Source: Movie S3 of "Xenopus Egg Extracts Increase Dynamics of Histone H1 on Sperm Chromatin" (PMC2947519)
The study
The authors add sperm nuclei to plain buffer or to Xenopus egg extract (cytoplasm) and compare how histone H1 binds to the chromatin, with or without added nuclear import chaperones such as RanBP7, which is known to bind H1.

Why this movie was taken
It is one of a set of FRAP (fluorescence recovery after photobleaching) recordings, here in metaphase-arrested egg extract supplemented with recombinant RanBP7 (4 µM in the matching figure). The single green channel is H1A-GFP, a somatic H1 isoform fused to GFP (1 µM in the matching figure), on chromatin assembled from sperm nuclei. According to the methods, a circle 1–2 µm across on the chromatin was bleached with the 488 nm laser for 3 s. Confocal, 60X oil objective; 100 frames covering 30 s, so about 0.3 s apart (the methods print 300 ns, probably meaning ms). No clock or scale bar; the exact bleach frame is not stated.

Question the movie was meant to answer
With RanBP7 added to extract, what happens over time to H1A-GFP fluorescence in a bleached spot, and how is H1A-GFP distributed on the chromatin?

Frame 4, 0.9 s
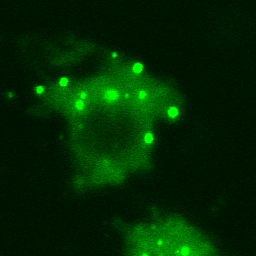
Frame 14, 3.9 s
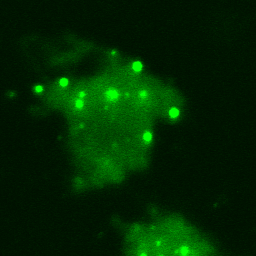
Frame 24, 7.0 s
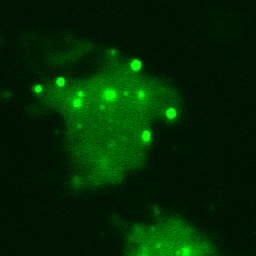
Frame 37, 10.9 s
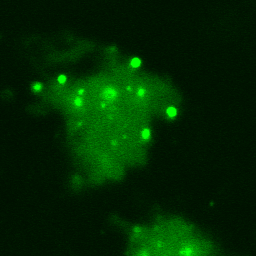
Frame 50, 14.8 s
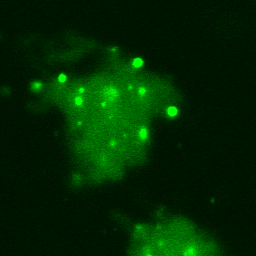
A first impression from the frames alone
The bleached mass evens out internally but levels off below its neighbour, as if it were a partly closed H1 pool. By my notes, zone and surroundings converge on about 74-77% of pre-bleach by 30 s, while the neighbour holds about 88%. If all bound H1 exchanged freely with a large extract reservoir on the same seconds timescale, both masses should approach a similar level. A shared, even deficit suggests two steps: fast hopping or rebinding within the mass, and slower exchange with the extract. H1 may be released and recaptured locally many times before escaping, or the soluble pool may be small. The rise from 57% to 77% in the section could then come largely from chromatin above and below the plane. This qualifies the idea that the extract supplies most of the replacement. Focus drift and unequal imaging bleach are the main alternatives.

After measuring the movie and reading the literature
Bleached chromatin refills mostly from outside the section
After one spot is bleached, the glowing linker histone on the whole chromatin clump becomes nearly even within about 30 seconds but stays a little dimmer than unbleached chromatin nearby; in both clumps filmed in egg extract most of the lost signal comes back from outside the imaged section, so the clump is not a closed pool, and sideways sharing inside it is not proven.

First, the limits. The decisive tests, bleaching a whole mass and following it in depth for minutes, cannot be run on these files, and the direct test for sideways flow mostly came out against it in this movie. There is one bleached mass with RanBP7 and one without.

The first reader saw the bleached mass become uniform at about three quarters of its starting brightness while a neighbour stayed brighter, and suggested a partly closed H1 pool.

The evening-out is real. With foci masked and motion tracked, the bleached zone climbs from 0.27 to 0.75 while chromatin beyond it slips from 0.845 to 0.74-0.77. The mass ends below the neighbour with all three neighbour regions used, but by 12%, 8% or 3%, and some wings of the bleached mass match the neighbour. Focus and shape changes are visible. The zone has not levelled off; it still gains 0.78% per second over the last 15 s.

The strong closed-pool reading fails. Shuffling within the section cannot reduce its total deficit, yet that falls from 0.32-0.36 to 0.03-0.10. A lateral-only model fits badly in 2 of 2 masses and with 5 of 5 references. Movie S2 shows the same shared deficit: mass 0.75, arm 0.86. So most refill comes from outside the section; extract and out-of-plane chromatin cannot be told apart.

A smaller lateral route is open. Adding it improves every fit. Against it, the bleach profile keeps its width while filling, and a dip and return of the flanks, which bleached H1 moving in could cause, appears in 5 of 10 comparisons in S2 but only 2 of 24 in this movie. Outside supply alone, with focus error, remains nearly as likely.

The buffer movie is a useful control. Its raw bleached zone does not recover (0.095 to 0.083) and unbleached chromatin falls to 0.48 through imaging; dividing zone by whole gives a rise from 0.126 to 0.212. Fig 1C shows a larger rise of the same kind, about 15% to 33%. The extract curve reaches about 93%, where my raw zone reaches 0.75 and zone/mass 0.975. Published curves were therefore probably normalised to a whole-mass trend, which would hide a shared deficit; the paper does not say so in the passages I read.

Both ideas are known: H1 recovery in nuclei mixes diffusion and binding (PMC4053610), and a large bleach lowers attainable recovery (PMC4446327). This is an ordinary FRAP consequence with an unproven hint of local recapture.

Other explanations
(1) Outside supply only at a single rate, the residual gap and better two-route fit being due to focus drift, shape change and reference choice: about 40% (a version of the open pool). For: constant profile width, 22 of 24 S3 flank comparisons without dip-and-return, floor 0.01 and K-only rms 0.027 with the upper neighbour, refocusing. Against: worse fit with 5 of 5 references, clearly so in S2.
(2) Mostly closed mass fed by lateral hopping: under 5%. Deficit falls by about 70% or more; lateral-only fit fails.
(3) A slowly exchanging or immobile fraction: about 10%. For: floors of 0.07-0.12 with two of three references. Against: a local immobile fraction should leave the residue in the spot, whereas with nb_core it is 0.13 at the centre and 0.12 at the edge.
(4) Depleted soluble pool: not measurable; background is 20.4 then 20.05 grey levels with unknown offset. It would lower both masses.
(5) Unequal imaging bleach: cannot be excluded. Unbleached H1 in buffer falls to 0.48 by 28-30 s, so imaging bleach can be large, but laser settings may differ and both masses are in the same scan.

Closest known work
Nearest: PMC4053610 (opened): H1 FRAP in live interphase nuclei; half-time grows with strip width but less than pure diffusion predicts, so diffusion and binding both contribute; apparent D 0.011-0.019 um2/s, about 25% immobile up to 50 s. Same kind of mixed mechanism; differs in being enclosed nuclei, not open mitotic chromatin in extract.
PMC4446327 (opened): a large intentional bleach lowers whole-image fluorescence, prevents full recovery, may be mistaken for an immobile fraction, and is corrected by whole-image normalisation. Same principle, no H1.
PMC6095493 (opened in part): H1 exchange between Aspergillus nuclei in recordings of many minutes; different process.
PMC3415426 (abstract only): imaging bleach in FRAP models. PMC5774818 (abstract only): H1 models with weakly and strongly bound populations.
Left as new: only the measurement, in one mass with RanBP7 and one without, that in-section loss is mostly refilled from outside within 30 s.

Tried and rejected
Whole-frame rigid alignment: regions move differently, so local tracking was used. Integrated neighbour total: cut by the frame edge and noisy. Right flank's drop at about 5-8 s as lateral flow: sudden, looks like focus or shape change. Single S2 flank dip (0.93 to 0.86 to 0.93, ratios) as proof of lateral exchange: withdrawn as general evidence after the sector count (5 of 10 in S2, 2 of 24 in S3); the pass threshold there counts frame noise only, not motion or focus, so even the passes are uncertain. Profile widening: not seen. Strict closed pool: rejected. Soluble depletion: not measurable.

